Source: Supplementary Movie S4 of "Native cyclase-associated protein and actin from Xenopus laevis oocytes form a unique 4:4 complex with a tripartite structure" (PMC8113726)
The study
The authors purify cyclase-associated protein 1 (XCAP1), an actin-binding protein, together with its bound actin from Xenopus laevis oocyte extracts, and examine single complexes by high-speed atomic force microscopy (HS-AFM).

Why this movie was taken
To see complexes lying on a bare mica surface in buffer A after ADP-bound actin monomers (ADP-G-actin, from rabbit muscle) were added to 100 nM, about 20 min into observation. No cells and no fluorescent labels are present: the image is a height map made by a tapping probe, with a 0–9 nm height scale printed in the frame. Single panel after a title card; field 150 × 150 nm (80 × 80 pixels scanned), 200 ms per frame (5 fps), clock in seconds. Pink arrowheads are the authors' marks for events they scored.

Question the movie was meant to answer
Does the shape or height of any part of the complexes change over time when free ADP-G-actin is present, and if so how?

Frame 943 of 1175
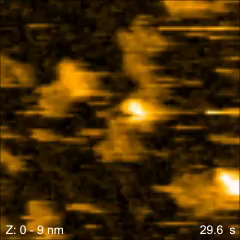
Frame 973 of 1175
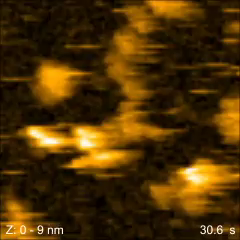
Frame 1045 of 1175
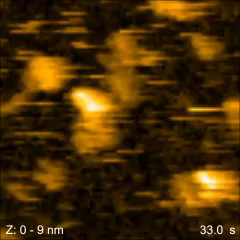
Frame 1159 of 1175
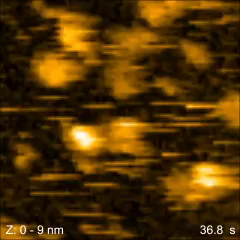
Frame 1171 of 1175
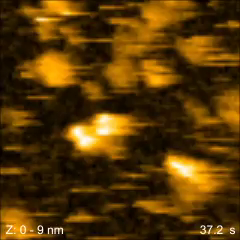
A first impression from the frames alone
One arm changes height repeatedly beside a mostly tall partner, with long and short low periods. Seen: one end is low from 34.6 to 35.4 s, tall at 35.6 s, low at 35.8 s, tall at 36.2–36.6 s, low at 36.8 s and tall again at 37.0 s. Its partner dips only at 35.0 s. Inference: the arms are not locked together, and there may be two kinds of low state: a brief one from tipping or motion of a loaded arm, and a longer one from actin loss.

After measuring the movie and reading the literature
Actin-carrying arm flickers; briefest dips are probably blur
In one CAP–actin complex, one arm turns low for about a second, which the authors already plot, and then fades in three later scans while its partner stays tall; these brief fadings are probably a tethered arm moving faster than the probe can draw it, but that cause is untested.

Three decisive tests are missing: tapping force, scan speed and free-actin level cannot be varied in these films. The fit for two kinds of low period was run and does not favour two (n=4 dwells). What follows about cause is inference, and it concerns one complex.

The complex has a middle body and two arms; an arm is 'high' (7.5 nm) when thought to hold actin and 'low' (3.3 nm) when not. From 33.4 to 37.4 s one arm is nearly fixed, so identities can be followed. In the 15 scans from 34.6 s, the fixed arm is tall in 14 and dips once, at 35.0 s. The other arm is low for five scans (34.6–35.4 s), tall at 35.6 s, low at 35.8 s, intermediate at 36.0 s, tall from 36.2 to 36.6 s, intermediate at 36.8 s, then tall to the end. The reported pattern therefore holds in part: 36.8 s is not a true low and 36.0 s was missed. A neighbouring complex stays tall and noise on bare mica is unchanged, so this is not a whole-scan fault.

That the arms change independently is supported, and it is the authors' own conclusion. Fig. 5D plots this complex with the five-scan low, but omits the four scans with brief dips.

The brief dips are probably, at about 65%, a tethered arm moving between scan lines. Three of four are on the wandering arm and two of four still touch a nearly tall object on two or three lines. In Movie S1, three times faster and without added actin, 4 of 56 scans lose one tall peak for a single 66 ms scan: one is a streak, one a faint smear and two are intermediate. Fig. 2G leaves these moments unshaded.

Several measurements go against that reading. Two of four dip scans, 35.0 and 35.8 s, contain no tall line. The fixed arm dips too. Streaking around the arm only weakly separates dips from other scans, and its largest value is in the long low. The estimated 9% chance of refilling within one scan comes from a plot that leaves brief dips out. Brief tipping, partial actin loss or true loss and return remain possible.

Raster distortion of moving molecules is known (PMC7592071), as is brief disappearance of a Cas9 domain (PMC5681550). What is left as new is small: brief dips missing from one published trace. Whether scoring them would alter conversion rates is untested.

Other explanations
1. True actin loss and return within 0.2–0.4 s, about 15%. For: 2 of 4 dip scans have no tall line; free actin present. Against: the scored refilling rate is slower, and 4 single-scan dips in Movie S1 recover in 66 ms without added actin, though bound actin there could also come and go.
2. Tipping or loss of one of two actins, about 15%. For: intermediate heights at 36.0 and 36.8 s here and at 3.89 and 4.09 s in Movie S1; six arm-brightness states in PMC12363965. Against: at 36.0 and 36.8 s only 2–3 tall lines, not a full-width dome.
3. Whole-scan fault, under 5%. Neighbour stays tall and bare-mica noise is unchanged.
4. Arm-identity swap: unlikely here because one arm is pinned; not excluded elsewhere in the movie.

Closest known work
Nearest, opened: PMC8113726 (source; passages and Figs 2–5): same complex, independent reversible conversions stated and plotted. Left as new: only that 4 scans with brief dips are missing from Fig. 5D, a scoring detail.
PMC12363965 (passages opened): same group, six arm-brightness states on mica; static classes, no flicker timing in those passages.
PMC5681550 (passages opened): Cas9 HNH protrusion 'frequently disappeared for a short time', later stayed low; same kind of event, different protein, read as conformational motion.
PMC7592071 (passages opened): raster asynchronicity can 'miss or duplicate a part of molecule'; the mechanism preferred here.
PMC13703239 (passages opened): CAP review; nothing on arm flicker in those passages.
PMC7496922 and PMC11475364 (openings only): tip disruption of binding; sub-100 ms dwell times dependent on linker.

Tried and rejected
Two low-dwell classes: n=4 dwells, two exponentials not favoured (BIC 12.5 vs 13.2; 13.8 vs 16.4 if 36.0 s counts as low). This cannot decide.
Chance of at least 3 one-scan recoveries in 4 under the scored rate: 0.003; window chosen after the fact and rate partly circular, so not used as proof.
Global noise as cause: rejected, no difference in this window or between 15 one-peak and 27 other scans at 2.2–10.4 s (1.88 vs 1.90, p=0.61).
A band just below the complex had its highest streaking in this window in the dip scans, but it overlaps the complex's edge and the bare-mica areas did not repeat it, so it is not used.
The 15 of 42 one-peak scans at 2.2–10.4 s include merged arms; they suggest but do not show that dips are common.

